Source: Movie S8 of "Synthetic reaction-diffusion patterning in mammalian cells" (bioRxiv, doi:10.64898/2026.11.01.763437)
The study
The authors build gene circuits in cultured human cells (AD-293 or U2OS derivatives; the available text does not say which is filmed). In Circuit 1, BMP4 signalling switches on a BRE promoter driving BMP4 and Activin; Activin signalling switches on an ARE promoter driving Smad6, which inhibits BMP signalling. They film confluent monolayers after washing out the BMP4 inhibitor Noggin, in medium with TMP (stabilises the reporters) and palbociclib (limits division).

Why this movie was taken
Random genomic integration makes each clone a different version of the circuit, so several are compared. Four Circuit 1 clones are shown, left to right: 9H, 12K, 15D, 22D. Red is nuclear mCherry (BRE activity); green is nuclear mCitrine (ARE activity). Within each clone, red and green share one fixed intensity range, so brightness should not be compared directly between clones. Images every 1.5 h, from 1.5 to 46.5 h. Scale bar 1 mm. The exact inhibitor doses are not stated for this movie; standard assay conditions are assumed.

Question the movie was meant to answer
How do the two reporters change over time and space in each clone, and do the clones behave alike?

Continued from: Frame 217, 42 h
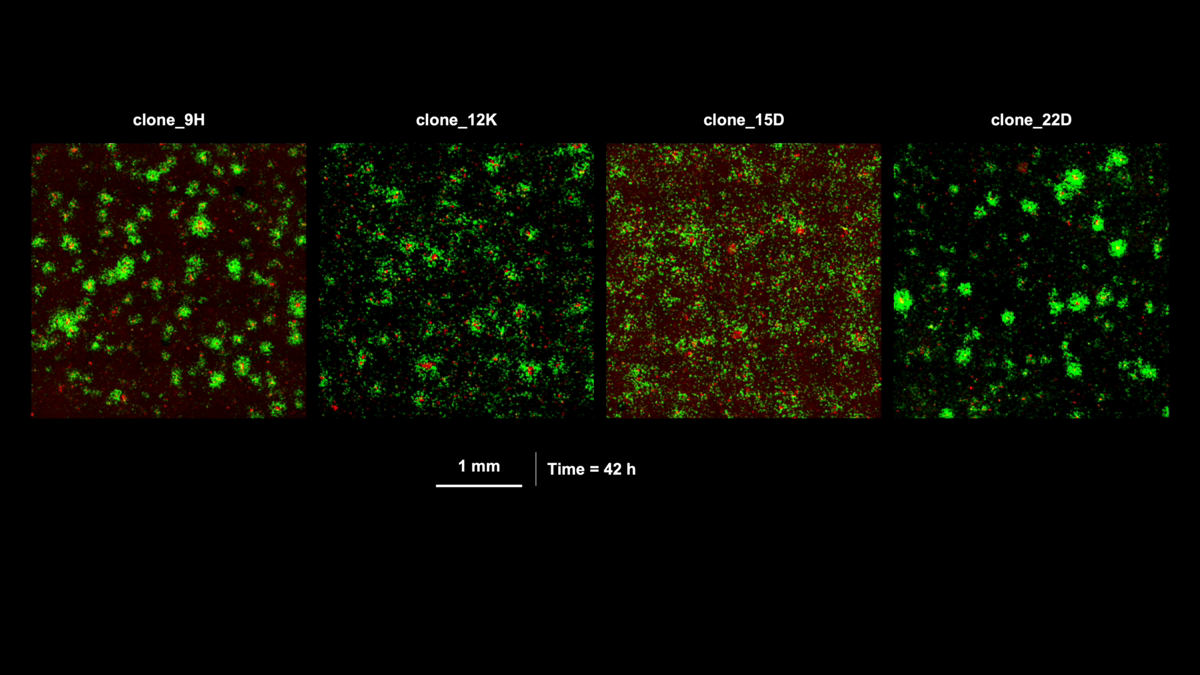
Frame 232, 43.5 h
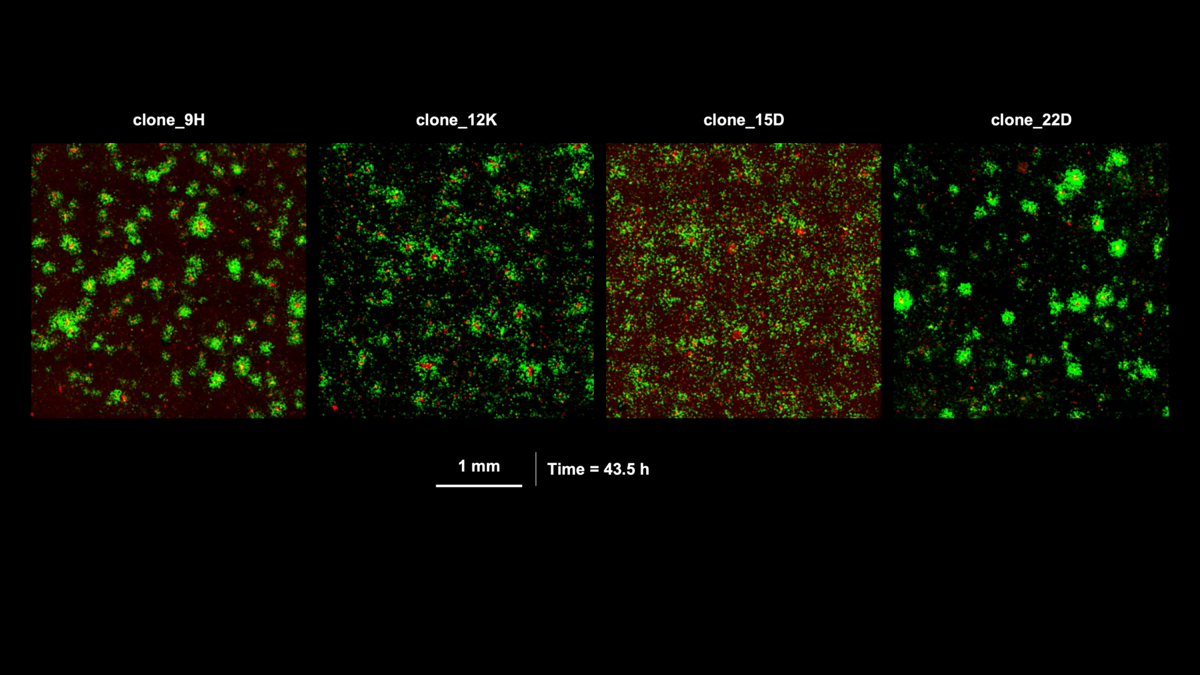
The clones are nearly holding their patterns, with only slow local gain in 22D. From 42 to 43.5 h, the 22D group that first lit up around 37.5 to 39 h, just right of the paired mid-monolayer clusters, fills in slightly more around its mCherry-positive centre. A sparse group near the top left also becomes a little clearer around its own centre. Both gains fit BRE-active cells still supplying Activin to near neighbours, although stable mCitrine would also build up for hours after ARE activity had levelled off.

The pair of mCherry-positive nuclei near the upper right cluster still has only sparse responders, hours after its BRE signal was first noted. Delay alone is therefore a less likely explanation, and those cells probably release too little Activin.

Clones 9H and 12K keep their patches, and 15D keeps its mixed, monolayer-wide response. No clone shows BRE spreading outward or shutting down, so activation stays local or capped without visible reversal.

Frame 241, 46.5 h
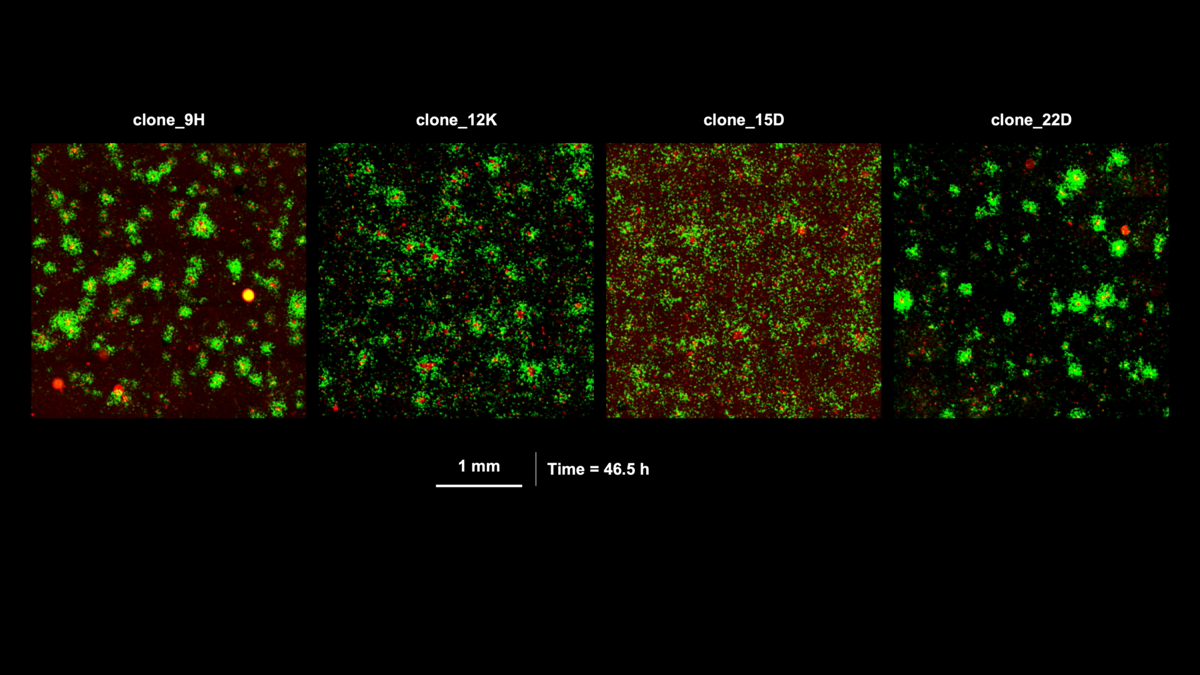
The circuit is ending this recording with patterns that change only slowly, with no BMP wave and no visible BRE shutdown. From 43.5 to 46.5 h, most patches and mCherry-containing centres in 9H, 12K and 22D keep their positions, but some still build: the youngest 22D group gains about a third, several 9H patches become denser, and 12K shows more mCherry-positive nuclei, partly through a brightness step in the last time point. A few older groups keep fading. Local Activin supply balanced by capture and reporter loss would explain the slow change, although TMP-stabilised reporters could outlast a recent drop in signalling.

The large discs that appear abruptly in 9H at 45 h, and probably the new compact mCherry-channel spot in 22D, are too large and sudden for nuclear reporter synthesis and are more likely debris. Clone 15D's compact mixed spot vanishes at the same time, as debris would.

The clones therefore behave differently: 9H and 22D form compact ARE-positive clusters, 12K forms looser ones among scattered positive cells, and 15D maintains a mixed response across its monolayer. Different integrations probably set ligand output, leak and brake strength differently, but reporters alone cannot separate these or show Smad6 acting.

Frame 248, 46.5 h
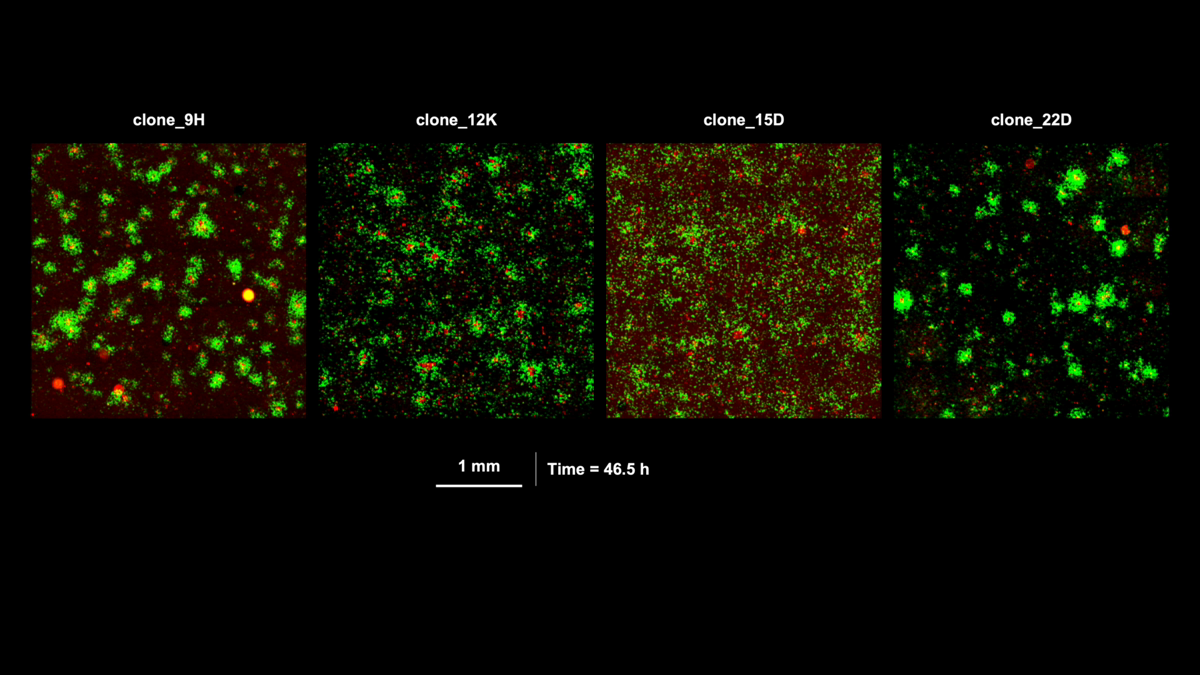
The clock still reads 46.5 h, so no biological time has passed. The identical reporter patterns are the same final time point and add no evidence that the circuit has reached a steady state.

This end point does show how 12K is organised. Several clusters have a compact core of adjacent mCherry-positive nuclei inside a wider, looser zone of mCitrine-positive cells. BRE activity therefore stays more confined than the ARE response around it. Cells in the core may sustain one another through BMP4 while their Activin reaches further and, through Smad6, keeps the surrounding cells from joining. That would be local activation with longer-range inhibition, but descent of the core cells from one highly responsive cell would look similar. Many isolated mCherry-positive nuclei lack such a zone, so BRE activity alone again does not predict the response. Testing the brake would require removing Smad6 or blocking Activin receptors and seeing whether the cores spread.

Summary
In this circuit, BMP4 amplifies itself through BRE and also drives Activin, which acts through ARE to make Smad6, a brake on BMP signalling. After Noggin washout, BRE was nearly silent, while 12K and 22D already had scattered ARE activity (1.5 h), probably leak or basal Activin. In 15D, BRE rose in dispersed cells from 4.5 h and ARE followed, rising until about 22.5 h and then levelling. Established BRE-positive nuclei plateaued by about 15 h, but new ones kept appearing to the end. Clone 9H built ARE patches (from about 9 h), mostly 150 to 200 µm across (22.5 h), many holding BRE-positive cells. In 12K, BRE-positive cores emerged within looser ARE zones. In 22D, scattered ARE peaked near 16.5 h and fell by about 60% while compact clusters grew, several around nuclei already BRE-positive (25.5, 36 and 39 h). Patches did not travel, but they were replaced: most of those present at 46.5 h in 9H, 12K and 22D were absent or weak at 22.5 h. Short-range Activin relay and Smad6 restraint fit this, but stabilised reporters could hide promoter shutdown, and neither Activin nor Smad6 was seen directly.

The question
The clones do not behave alike, and the movie shows this clearly. Frames at 22.5, 36 and 46.5 h show 9H with many compact ARE patches, often BRE-centred; 12K with BRE cores in looser ARE zones; 15D with both reporters mixed across its monolayer; and 22D with fewer, sharply separated ARE clusters. Starting states also differ (1.5 h), as do the time courses: 15D responds broadly by 10.5 h and its ARE map then changes least, while 9H, 12K and 22D keep losing and adding clusters after 22.5 h. No clone shows a travelling front. Why they differ is answered only partly at best, because integrations, ligand output and brake strength are not measured. A diffuse mCherry-channel rise in 9H and 15D could be dim BRE in most cells or background.

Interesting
1. BRE cores stay narrower than their ARE surroundings. Activin may reach further than BMP4 and, through Smad6, confine activation. In the authors' control (Movie S2), with Activin signalling blocked, ARE stays off and BRE spreads over most of the field by 60 h, which supports confinement by the Activin arm, though not in these clones. Lineage could still shape a core, although the authors report that sorted reporter states reset after replating. Block Activin receptors or remove Smad6 in each clone and see whether cores widen.

2. ARE patches turn over while BRE reporter at their centres often persists. Between 22.5 and 46.5 h, 19 of 47 patches in 9H and 24 of 38 in 22D lost more than half their signal, and most later patches were new. Sources may have shut off behind stable mCherry, or neighbours may have become insensitive to Activin. I am confident of the turnover, less so of its cause. Use short-lived reporters, and add Activin to faded patches.

3. Many BRE-positive nuclei never gain an ARE-positive neighbourhood: at 46.5 h, 40 to 50% of those in 9H, 12K and 22D lie in below-average ARE surroundings, yet almost every strong patch has a BRE-positive cell in or beside it. Activin release may need a threshold or several cooperating cells. Some spots may be debris. Seed known numbers of Activin-secreting cells among ARE reporter cells, and measure Activin transcripts in BRE-positive cells with and without responding neighbours.

